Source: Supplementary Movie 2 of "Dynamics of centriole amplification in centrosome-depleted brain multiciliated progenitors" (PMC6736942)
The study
The authors culture ependymal progenitors from newborn mouse brain, which normally make many centrioles, the bases of motile cilia, as they differentiate. They ask what the two pre-existing centrosomal centrioles contribute, removing them with centrinone, a Plk4 inhibitor given during proliferation and washed out before differentiation.

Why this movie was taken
It follows one live progenitor with no centrosomal centrioles ("0cc"); a companion movie shows a cell with both. Cells express Cen2GFP (centrin 2 fused to GFP, shown in grey), which labels centrioles and forming procentrioles. Single panel, spinning-disk microscopy, 63x, one image every 40 min; the printed clock runs from 00:00 to 34:40 (read as h:min). Scale bar 5 µm. "X" marks a Cen2GFP aggregate. Arrowheads mark centrin "halos" (immature procentrioles around organelles called deuterosomes) or "flowers" (more mature procentrioles); printed counts were made in 3D, so may not match the image. Neighbouring cells may also be in view.

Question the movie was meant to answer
In a cell lacking centrosomal centrioles, do Cen2GFP structures form, and if so where, when and how do they change?

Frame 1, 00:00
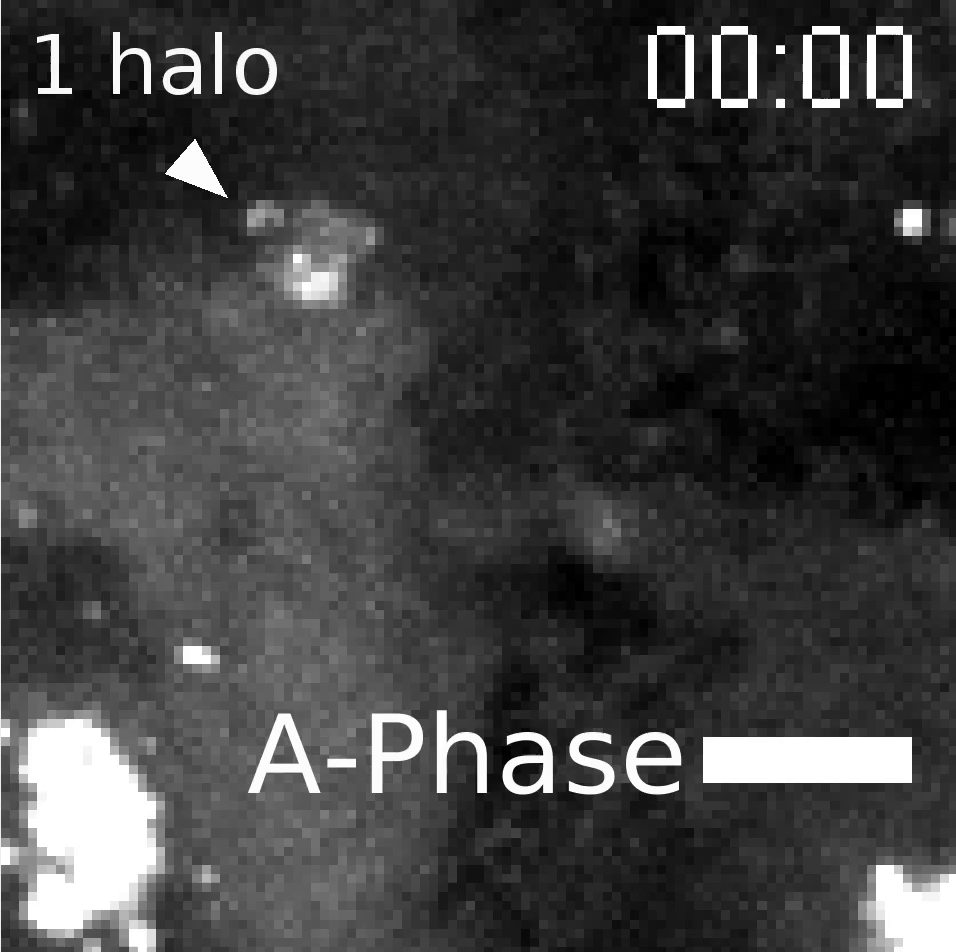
The cell is an ependymal progenitor committing to multiciliation, and it has already begun building centrioles although it should have no centrosomal pair to work from. Normally, such a progenitor starts with two centrosomal centrioles and amplifies them to dozens. Procentrioles, driven by Plk4, grow on the walls of the parent centrioles and, mostly, around deuterosomes, then mature, detach and dock at the apical membrane as basal bodies for the motile cilia that move cerebrospinal fluid. Because the younger parent centriole had been proposed as the site where deuterosomes arise, removing both parents tests whether they are needed to start, place or time amplification. Centrinone has been washed out, so Plk4 should be active again.

The cell is labelled as being in A-phase, the amplification stage, with one halo. Cen2GFP forms a small, faint ring there, consistent with immature procentrioles around a deuterosome, next to a diffuse patch and brighter grains in one confined region. That patch may be a local pool of centriole material, but one frame cannot show whether it feeds the halo. The compact bright doublet and the large saturated masses elsewhere could be aggregates or belong to neighbours; centrin signal alone does not identify a centriole.

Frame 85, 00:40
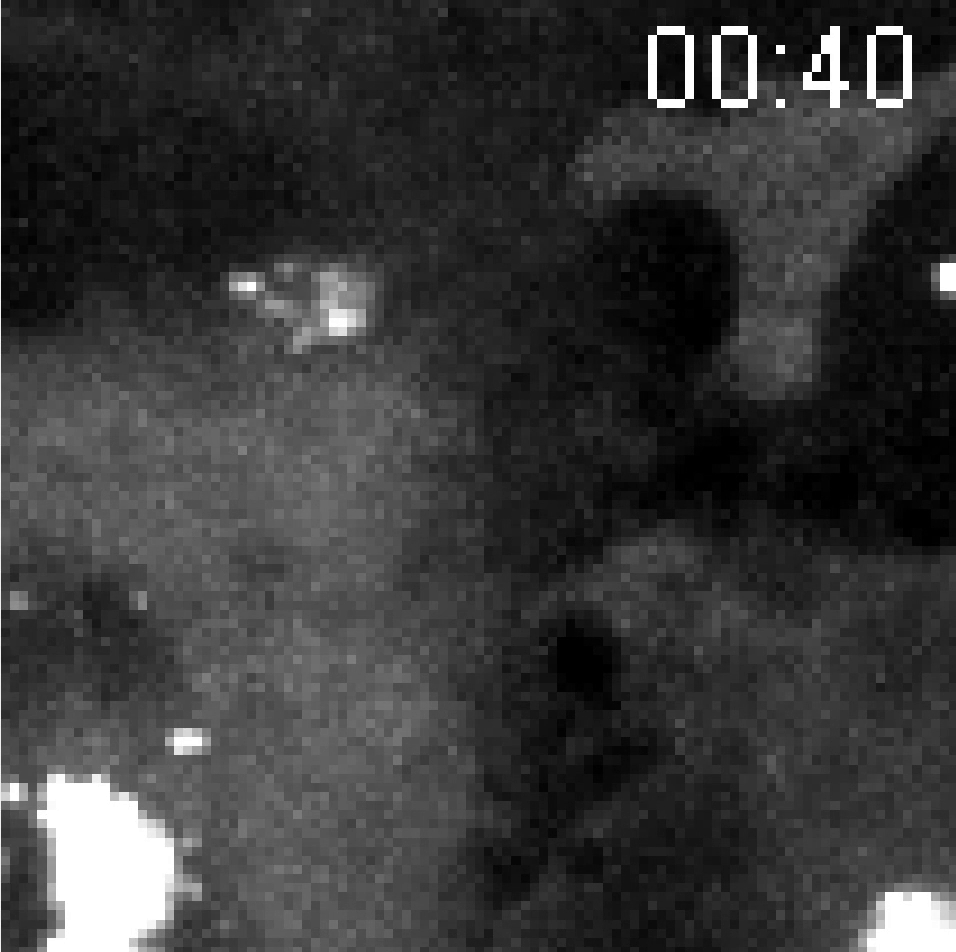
The progenitor keeps its centriole-building material together in one small region while rearranging it. Over 40 minutes the single cluster, only about 3 to 4 µm across, has become more granular. A bright focus now sits on the side where the halo was marked, the diffuse patch persists on the opposite side with a bright grain at its edge, and fainter grains lie between them. This could be centrin joining new procentrioles, or existing structures turning and separating; with one image every 40 minutes, and small depth changes altering what is in focus, the two cannot be told apart. The grains partly enclose a darker gap, but no halo is marked here, so I would not count a second one.

The patch's persistence makes a lasting local pool of centriole material more plausible, still without showing that it feeds the halo. The lobed cytoplasm now visible nearby probably belongs to a neighbour that moved or came into focus.

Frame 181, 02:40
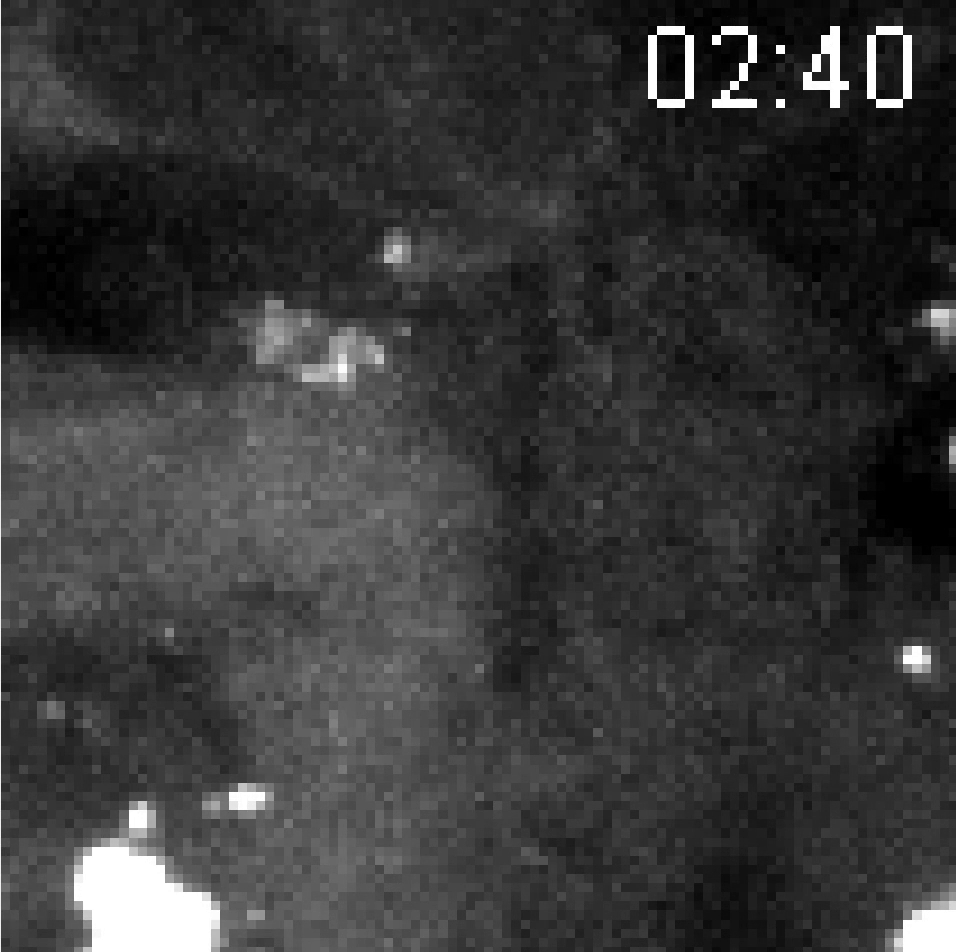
The progenitor is remodelling its centriole-building cluster without dispersing it, although it should have no centrosomal pair to act as an anchor. The Cen2GFP grains draw into a compact group by 01:20, stay tight at 02:00, then spread by 02:40 into a diffuse patch on one side and brighter, irregular grains on the other. The patch now lies on the opposite side from where it was at 00:40, so the cluster has probably turned or its material has been redistributed; a fixed pool feeding one fixed site looks less likely. Pericentriolar material held together by microtubules could provide the confinement, but neither is labelled here.

A separate focus appears about 3 µm away at 02:00 and persists at 02:40. It could be a grain that left the cluster, a procentriole group forming outside it, an aggregate, or a neighbour's centriole: a neighbouring cell body enters and leaves the plane within these two hours. No new halo is marked, so amplification has not clearly advanced.

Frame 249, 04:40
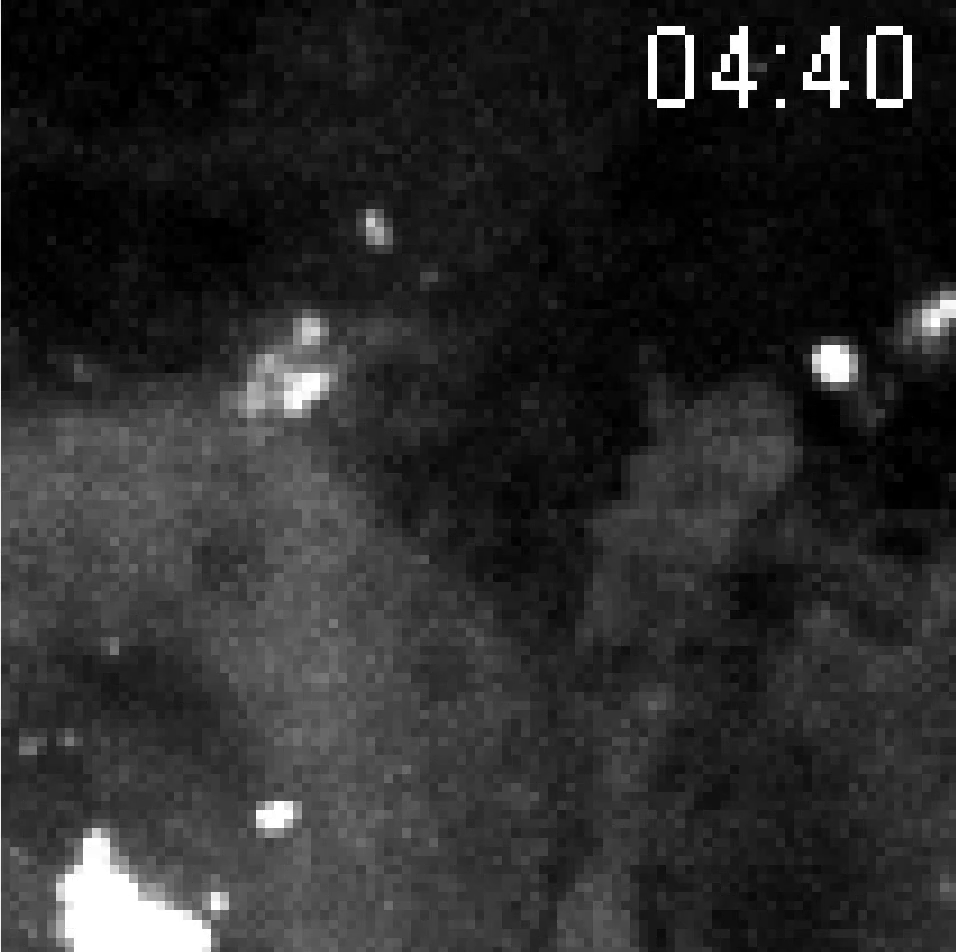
The progenitor is now concentrating Cen2GFP into fewer, brighter foci within the same small region, as expected if centrin is being loaded onto growing procentrioles. The cluster is smeared and elongated at 03:20, resolves into two or three distinct points by 04:00, and by 04:40 is compact again, with two strong foci beside dimmer grains. Grains crowding together or moving into the focal plane could also brighten it, and no halo is marked, so I would not count new deuterosomes yet.

The cluster stays at the edge of a broad, brighter body. Nuclear centrin could make a nucleus stand out, but this body is more than 10 µm across, runs out of view and encloses a darker oval, as cytoplasm would around a nucleus. It is more likely the body of a neighbouring or underlying cell, so where this progenitor's own nucleus lies is not established.

The separate focus persists throughout while its distance from the cluster grows from about 3 to 4 µm. It keeps moving with the cluster, making a passing neighbour less likely. The cell process that sweeps through nearby probably belongs to a motile neighbour.

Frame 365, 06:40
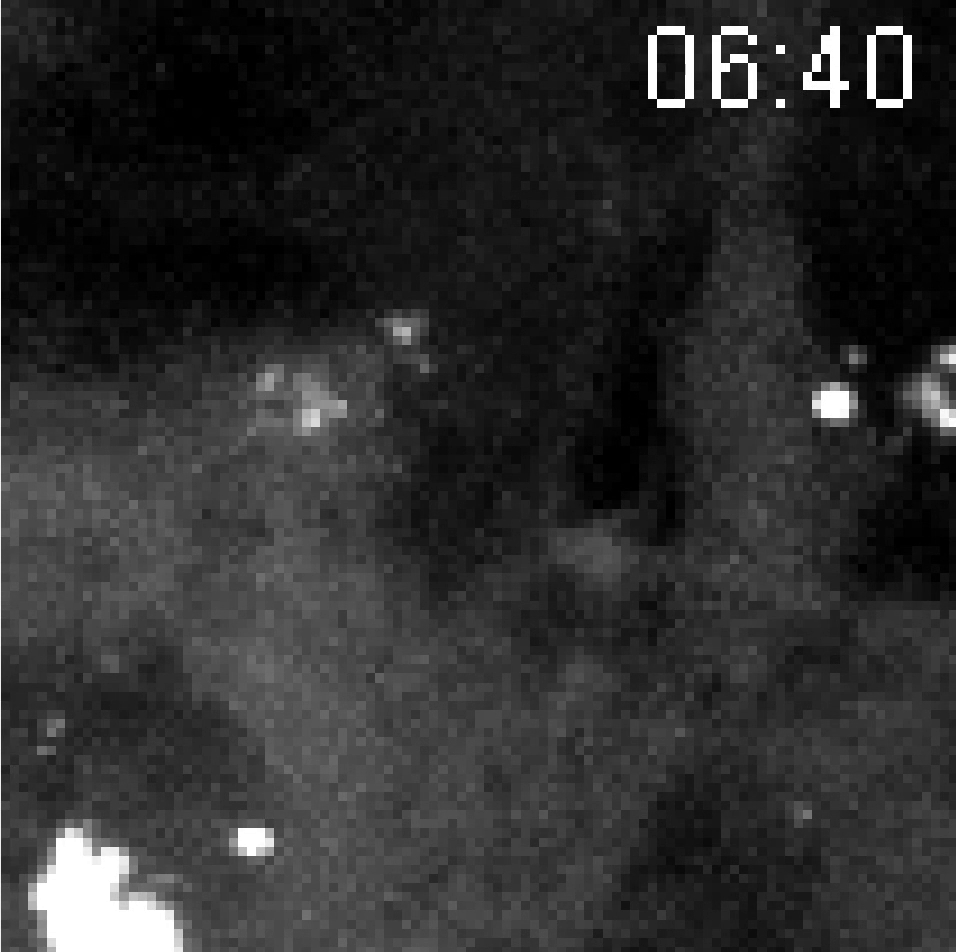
The progenitor has moved forward in amplification: three halos are marked at 06:00, up from one at the start, so it is making new procentriole groups even though it should have no centrosomal centrioles. Two of the halos are faint grains at the cluster's outer edge. The third is the separate focus, which corrects my open reading of it: it is more likely a deuterosome with immature procentrioles than an aggregate or a neighbour's centriole. By 06:40 it looks like a small group of grains and has come back from about 4 to 3 µm from the cluster, so the cell may be holding or drawing it back to the same region.

The cluster loosens from a dense spot into an open mesh of dimmer grains. The strong foci at 04:40 were therefore probably grains crowding together or lying in focus, not steady centrin loading. Halos at the cluster's margin would fit deuterosomes forming within this material and then moving outward, but their emergence is not resolved here.

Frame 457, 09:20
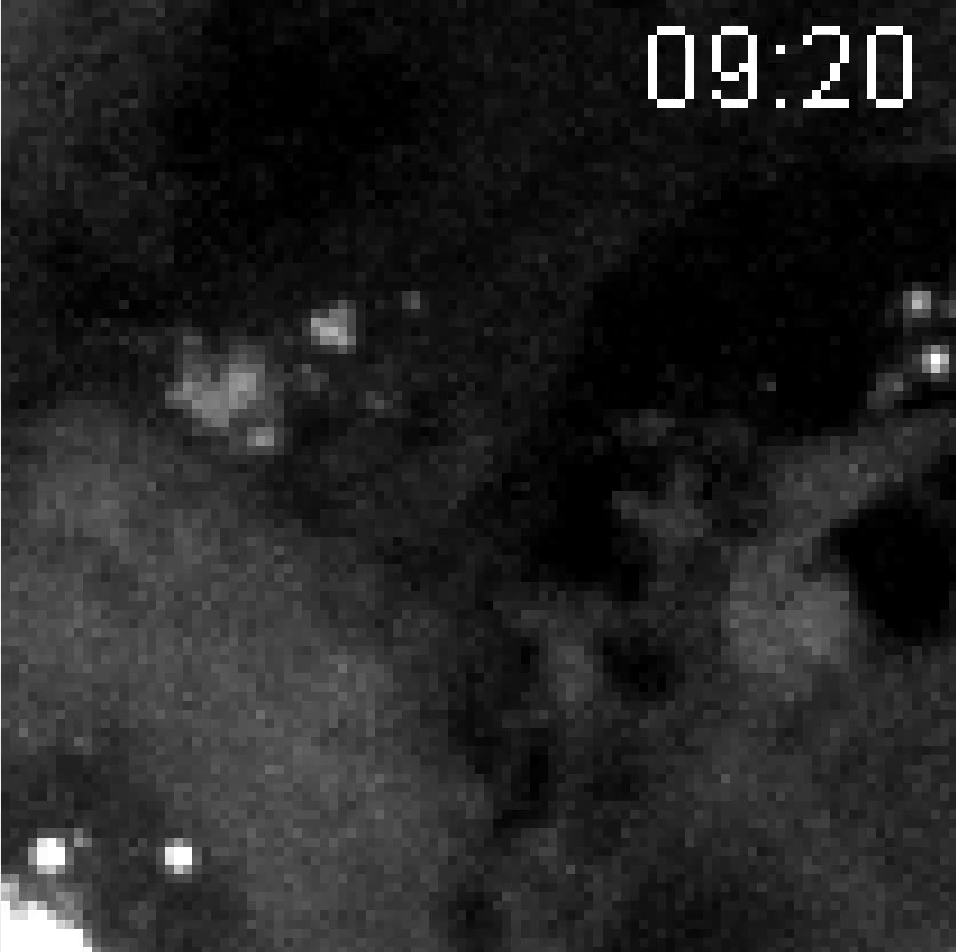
The progenitor keeps amplifying in one region, and procentriole material now appears in more separate groups around the original cluster. At 06:40 there was one clear satellite focus with a faint grain beside it; at 08:40 several small foci lie outside the cluster, and by 09:20 the main satellite is a broader clump of grains with fainter ones around it. This would fit new deuterosomes gaining procentrioles at the cluster's margin, although no halos are marked here and grains moving into focus could contribute.

The cluster tightens at 07:20, elongates by 08:00, then becomes a diffuse patch with a grain at its edge, so the pool is reshaped but neither disperses nor is visibly used up. The satellite stays about 3 µm from it, as at 06:40, so it comes no closer once back in the region. The cluster and the adjoining brighter body shift together, which could be movement of the cell layer as a whole and does not show that the two are attached.

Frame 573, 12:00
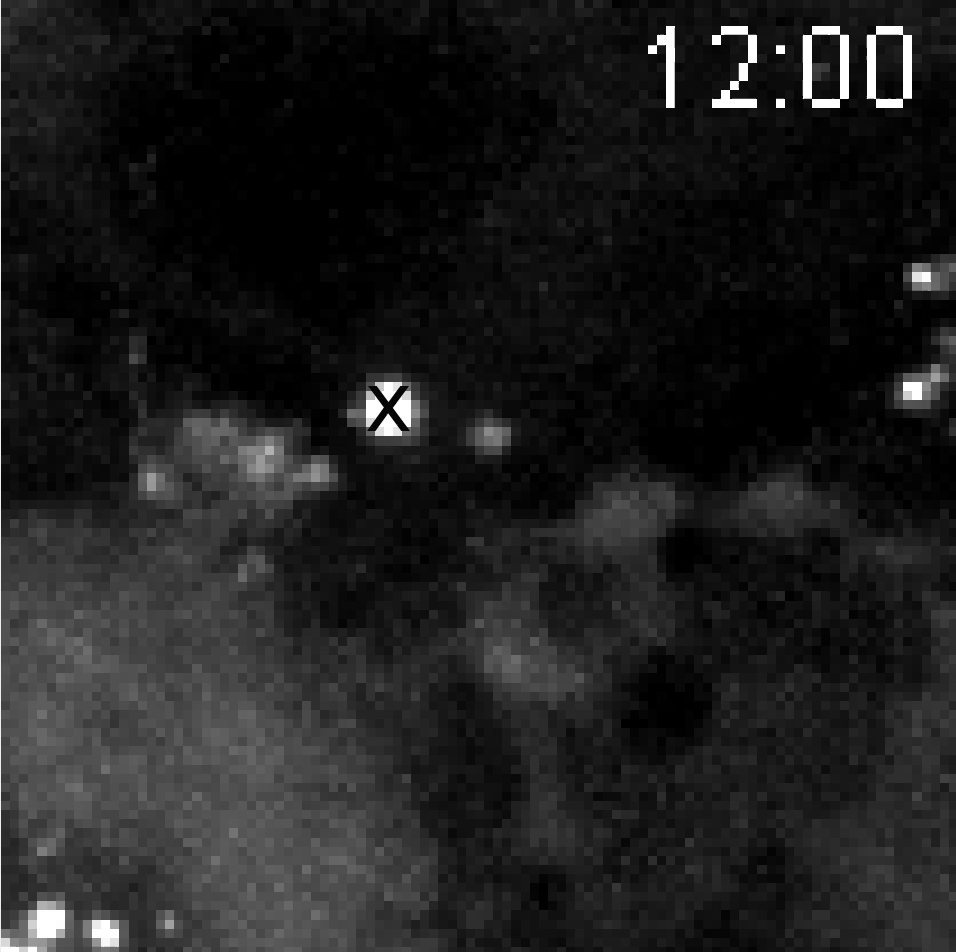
The progenitor is stretching its procentriole material into a band, with more separable groups but no clear sign of maturation. The compact cluster at 09:20 loosens, and at 10:40 several small foci lie beside it. By 12:00 it is a band about 4 µm long, more than half again its earlier length, lying along the edge of the adjoining brighter body, with distinct grains at both ends and a diffuse patch persisting within it. Deuterosomes carrying immature procentrioles and moving out of the pool would fit this, but so would the cluster turning or flattening into the focal plane, and no halos or flowers are marked.

A saturated Cen2GFP aggregate appears beside the cluster at 11:20 and lies farther from it by 12:00. Its sudden arrival suggests that it moved or came into focus, rather than gradual centrin loading, and its brightness should not be read as procentriole growth. It appears almost where the main satellite was at 10:40, so I can no longer follow that satellite with confidence; the dimmer focus beyond the aggregate could be another of the group.

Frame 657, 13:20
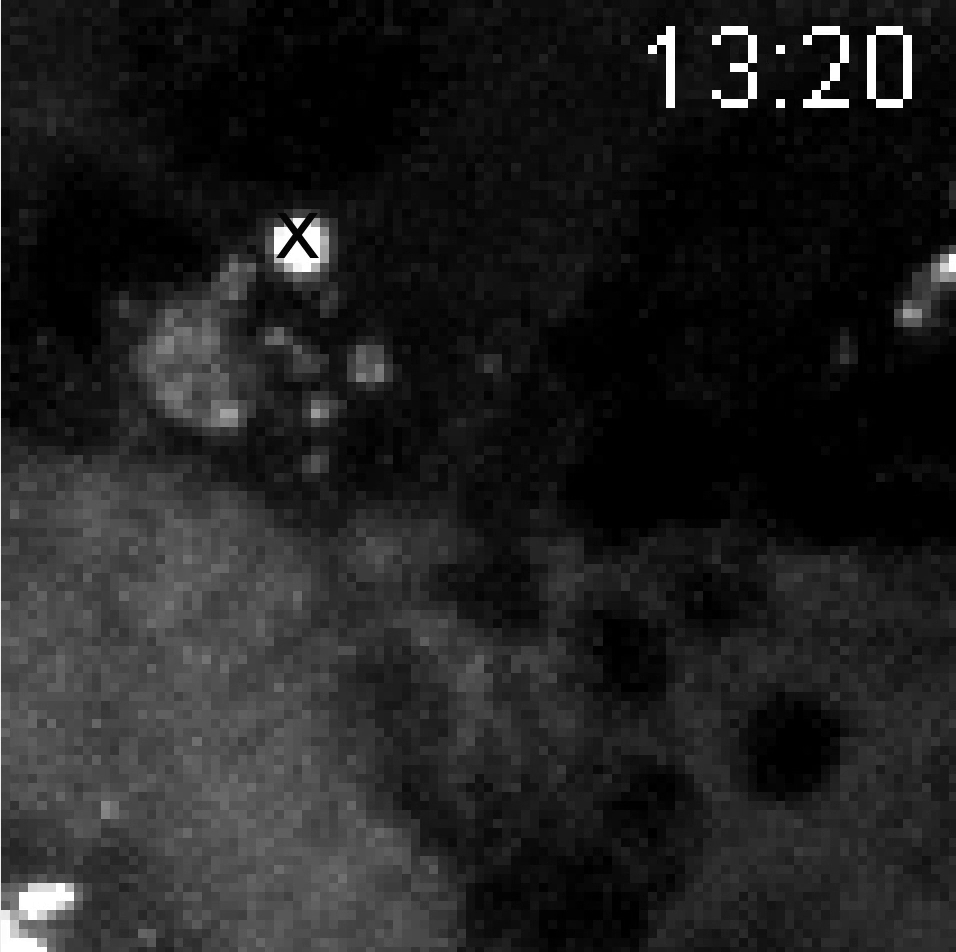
The progenitor is adding procentriole groups around its persistent centrin pool: five halos are marked at 12:40, up from three at 06:00, so amplification is progressing without the centrosomal pair. All five lie outside the pool, one on its far side and four in a loose group near the aggregate. That strengthens the idea that deuterosomes arise in or beside this material and end up around it, although none is seen leaving.

The pool itself contracts from the 12:00 band into a rounded patch, ring-like at 12:40 and finely granular with a bright edge grain at 13:20. The band was therefore probably a passing shape or orientation, not a lasting spread of the material. By 13:20 several foci remain separate, one broad enough to be a cluster of procentrioles, but no flowers are marked, so maturation is not shown.

The aggregate shifts in the same general direction as the pool, suggesting it belongs to this cell, while its change of position around the pool fits local cytoplasmic rearrangement.

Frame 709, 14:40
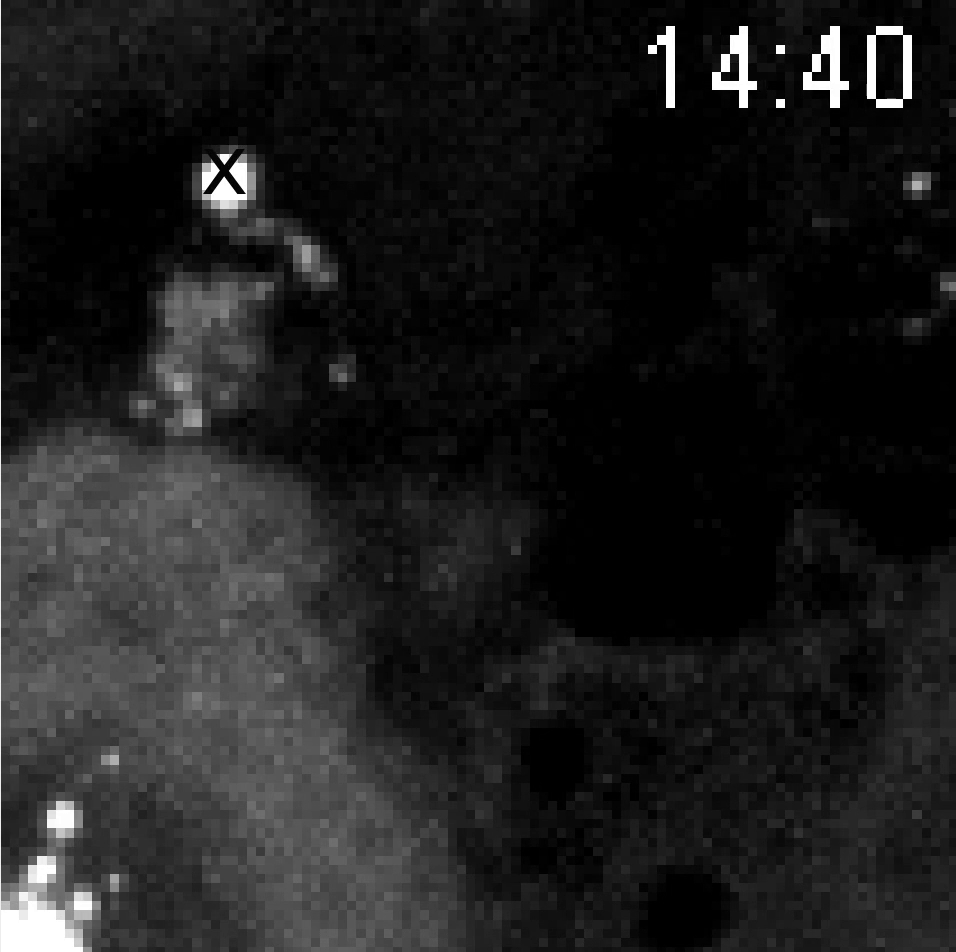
The progenitor is redistributing its procentriole material around the centrin pool, with no sign yet that the material is maturing. At 14:00 the foci beside the pool lie a little farther from it, while a grain appears between the pool and the adjoining brighter body. By 14:40 most of that lateral group is gone from view, leaving one small focus. Bright grains now gather at the pool's end nearest the brighter body, and a short curved row of foci lies next to the aggregate.

The grains could have been carried around the pool, perhaps along microtubules, or the whole assembly could have turned, taking some groups out of focus. At 40-minute intervals I cannot match individual foci, so the smaller number in view should not be read as lost procentrioles. No halos or flowers are marked.

The pool stays diffuse and in one place, so after more than 14 hours it is still not visibly used up. The separating foci at 14:00 were therefore not the start of a lasting dispersal.

